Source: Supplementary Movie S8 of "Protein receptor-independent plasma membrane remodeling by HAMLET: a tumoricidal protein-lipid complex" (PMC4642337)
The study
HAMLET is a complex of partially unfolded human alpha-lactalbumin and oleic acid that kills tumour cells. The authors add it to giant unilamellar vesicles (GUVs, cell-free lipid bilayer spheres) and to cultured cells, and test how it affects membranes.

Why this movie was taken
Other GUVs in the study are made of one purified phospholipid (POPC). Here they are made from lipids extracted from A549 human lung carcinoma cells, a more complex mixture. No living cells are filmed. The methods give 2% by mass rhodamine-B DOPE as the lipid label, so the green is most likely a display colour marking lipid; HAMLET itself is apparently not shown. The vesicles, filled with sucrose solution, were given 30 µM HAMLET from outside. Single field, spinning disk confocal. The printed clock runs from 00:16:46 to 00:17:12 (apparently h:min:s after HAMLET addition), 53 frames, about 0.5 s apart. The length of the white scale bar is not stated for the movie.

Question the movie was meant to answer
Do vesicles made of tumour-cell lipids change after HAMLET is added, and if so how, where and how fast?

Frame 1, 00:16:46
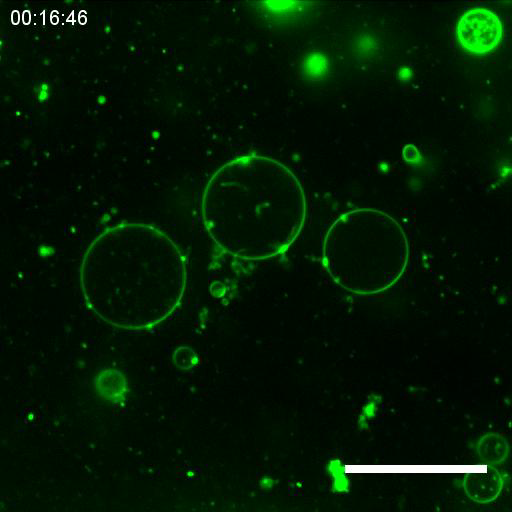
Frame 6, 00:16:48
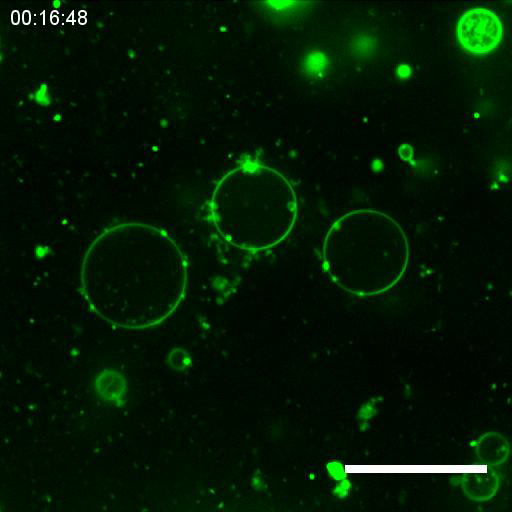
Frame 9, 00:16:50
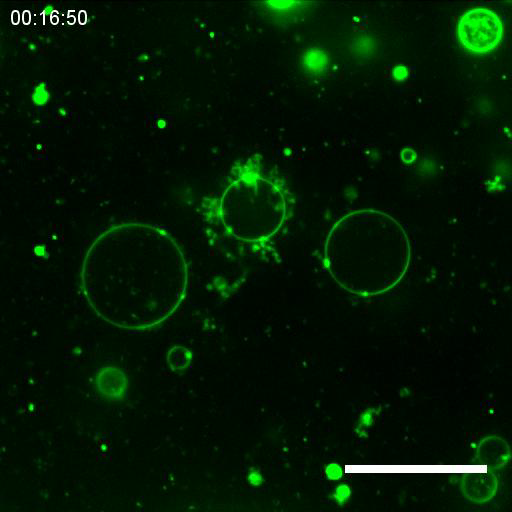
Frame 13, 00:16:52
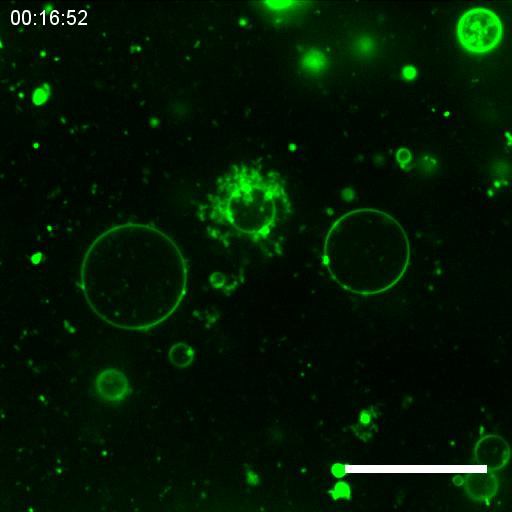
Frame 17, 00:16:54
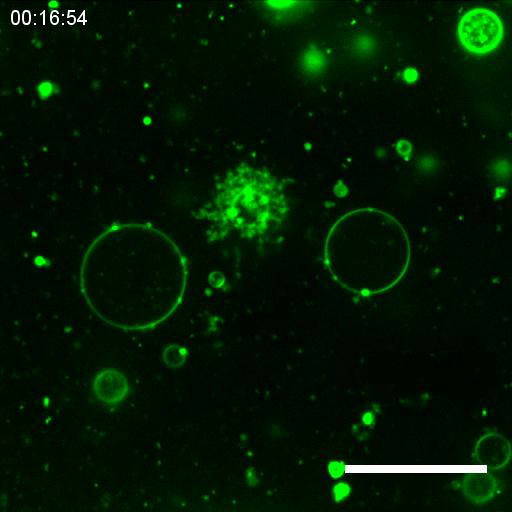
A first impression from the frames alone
Collapse does not speed up as the radius falls, which argues against a fixed pore under fixed tension. Frames: by the notes' measurements, relative diameter goes from 1 (frame 1) to about 0.81 (frame 6), 0.63 (frame 9) and 0.44 (frame 13). The radius therefore falls at a nearly constant pace, then slows. Established physics: pressure inside is 2 x tension / radius. One pore of fixed size and tension would make radius to the fourth power fall linearly, with strong late acceleration. A constant density of pores at constant tension would also accelerate, as 1/radius. Neither fits. Inference: total leak conductance times tension falls as the vesicle shrinks, or fluid escape is easy and the rate is set by how fast each patch of bilayer converts to folds. Fractional area loss first rises, then is roughly steady, which suggests a start-up phase followed by conversion per unit area. This gives a test of mechanism without a lumen dye.

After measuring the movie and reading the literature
A collapsing vesicle slows as it shrinks
One vesicle made of tumour-cell lipids starts to collapse slowly, speeds up for about two seconds and then slows as it gets smaller, which does not fit a single fixed hole, but other vesicles in the same study behave differently and the cause is untested.

What limits this collapse was not tested and cannot be from the movie: there is no lumen dye, no tension or viscosity change, and only one tumour-lipid vesicle collapses.

That vesicle does behave as the first reader said. As tubules spread from a few bright spots, its rim radius falls from 50.6 px to 41.6 at frame 6, 31.8 at frame 9, 23.1 at frame 13 and 17.4 at frame 17. It speeds up at first, runs at a steady pace for about two seconds, then slows. Over frames 5-15 an exponential misses by 0.33 px, a straight line by 1.19, constant pore density by 2.09 and a single fixed pore by 3.55. The inner edge of the rim gives the same order. Two neighbours stay within 0.05 px, and synthetic movies return the correct law in four of four cases, with a late bias of about 1 px.

The exact law is less secure. By the inner edge, late slowing is mild, and over frames 10-17 a straight line beats the exponential; by the rim, an exponential with a floor beats a plain one. The safe statement is that this vesicle shows no sustained late acceleration and fits neither simple pore law.

It is not general. Among five vesicles measured, two do not accelerate after start-up (S8 and the very slow S1B), one speeds up and then slows (S1A), one is undecided (S1C left), and one keeps speeding up to about a third of its size, fitting the constant-density law best (S1C right). The single fixed-pore law is best in none of five. So the argument against constant pore density holds in S8 but not for HAMLET as a whole.

Mechanism remains inference. A pore that shrinks, tension that relaxes, a supply that runs down, or membrane turning into tubules at its own pace would all give such a curve. The volume budget suggests that solute escapes, since about 90% of the lumen is gone by frame 13, more than narrow tubules could hold. The paper reports dye entry only after collapse in POPC vesicles; outward flow might hide an earlier leak, which is untested.

The curve is already in the source paper: Fig. 3C plots this vesicle with a straight slope and visible slowing, and Fig. 1C does so for POPC. The nearest modelled case is light-driven vesicle explosion. What is left is one fit comparison on one vesicle, ruling out a deliberately simple model.

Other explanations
(1) Fluid escape through a pore that shrinks, or under tension that relaxes: gives the same curve; a pore radius falling about as R^(4/3) would do. For: pore size, tension and edge tension are coupled. Against: no macropore is seen in the plane imaged, but one out of plane cannot be excluded. About 0.35. 
(2) Supply limit or crowding: HAMLET running down, or tangle blocking the rim. For: late slowing, floor in the rim fit, one-sided tangle. Against: the inner-edge fractional rate does not fall. About 0.2. 
(3) Measurement artefact. Against: still neighbours, second size measure, synthetic movies. For: rim and inner edge disagree after about frame 10, and tracker bias goes towards slowing (about 1 px). It could account for part of the late slowing, not for rejecting R^4 or R^2. About 0.1. 
(4) Constant density of pores at constant tension (R^2-linear): rejected in S8 but it is the best fit in S1C right and mid-collapse S1A, so it cannot be dismissed for HAMLET in general. 
(5) One fixed pore at fixed tension (R^4-linear): best in 0 of 5.

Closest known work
PMC4642337 (source, opened): same vesicle, same curve, read as a slope; no leak-law test. 
PMC11481189 (opened in passages), nearest modelled case: oxidised giant vesicles collapse with tubules sprouting from one pore, and R(t) is fitted with a spontaneous-curvature model. Same: tubules, shrinking R modelled. Differs: about 100 ms, a visible pore, light trigger. 
PMC8188222 (opened in passages): charged vesicles collapse to tubules after electroporation in hundreds of ms. 
PMC3705284 (opened in passages): melittin 'phased shrinkage' with particles on the surface. 
PMC2826418 (opened in passages): HAMLET binds membranes and causes leakage; no collapse kinetics in passages read. 
Left as new: only the fit comparison showing that S8 rejects R^4 and R^2 laws, for 1 vesicle.

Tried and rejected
Focus, drift and repeated-frame artefacts. Sessile-vesicle bias (goes the other way). A clean exponential law (inner edge and floor fit disagree). Generality of 'does not speed up' (S1C right against, S1A mixed). A shared rate constant across lipids (not claimed). Frames 18-22 of S8 and the first S1A lock failure were discarded; S1A was retracked.

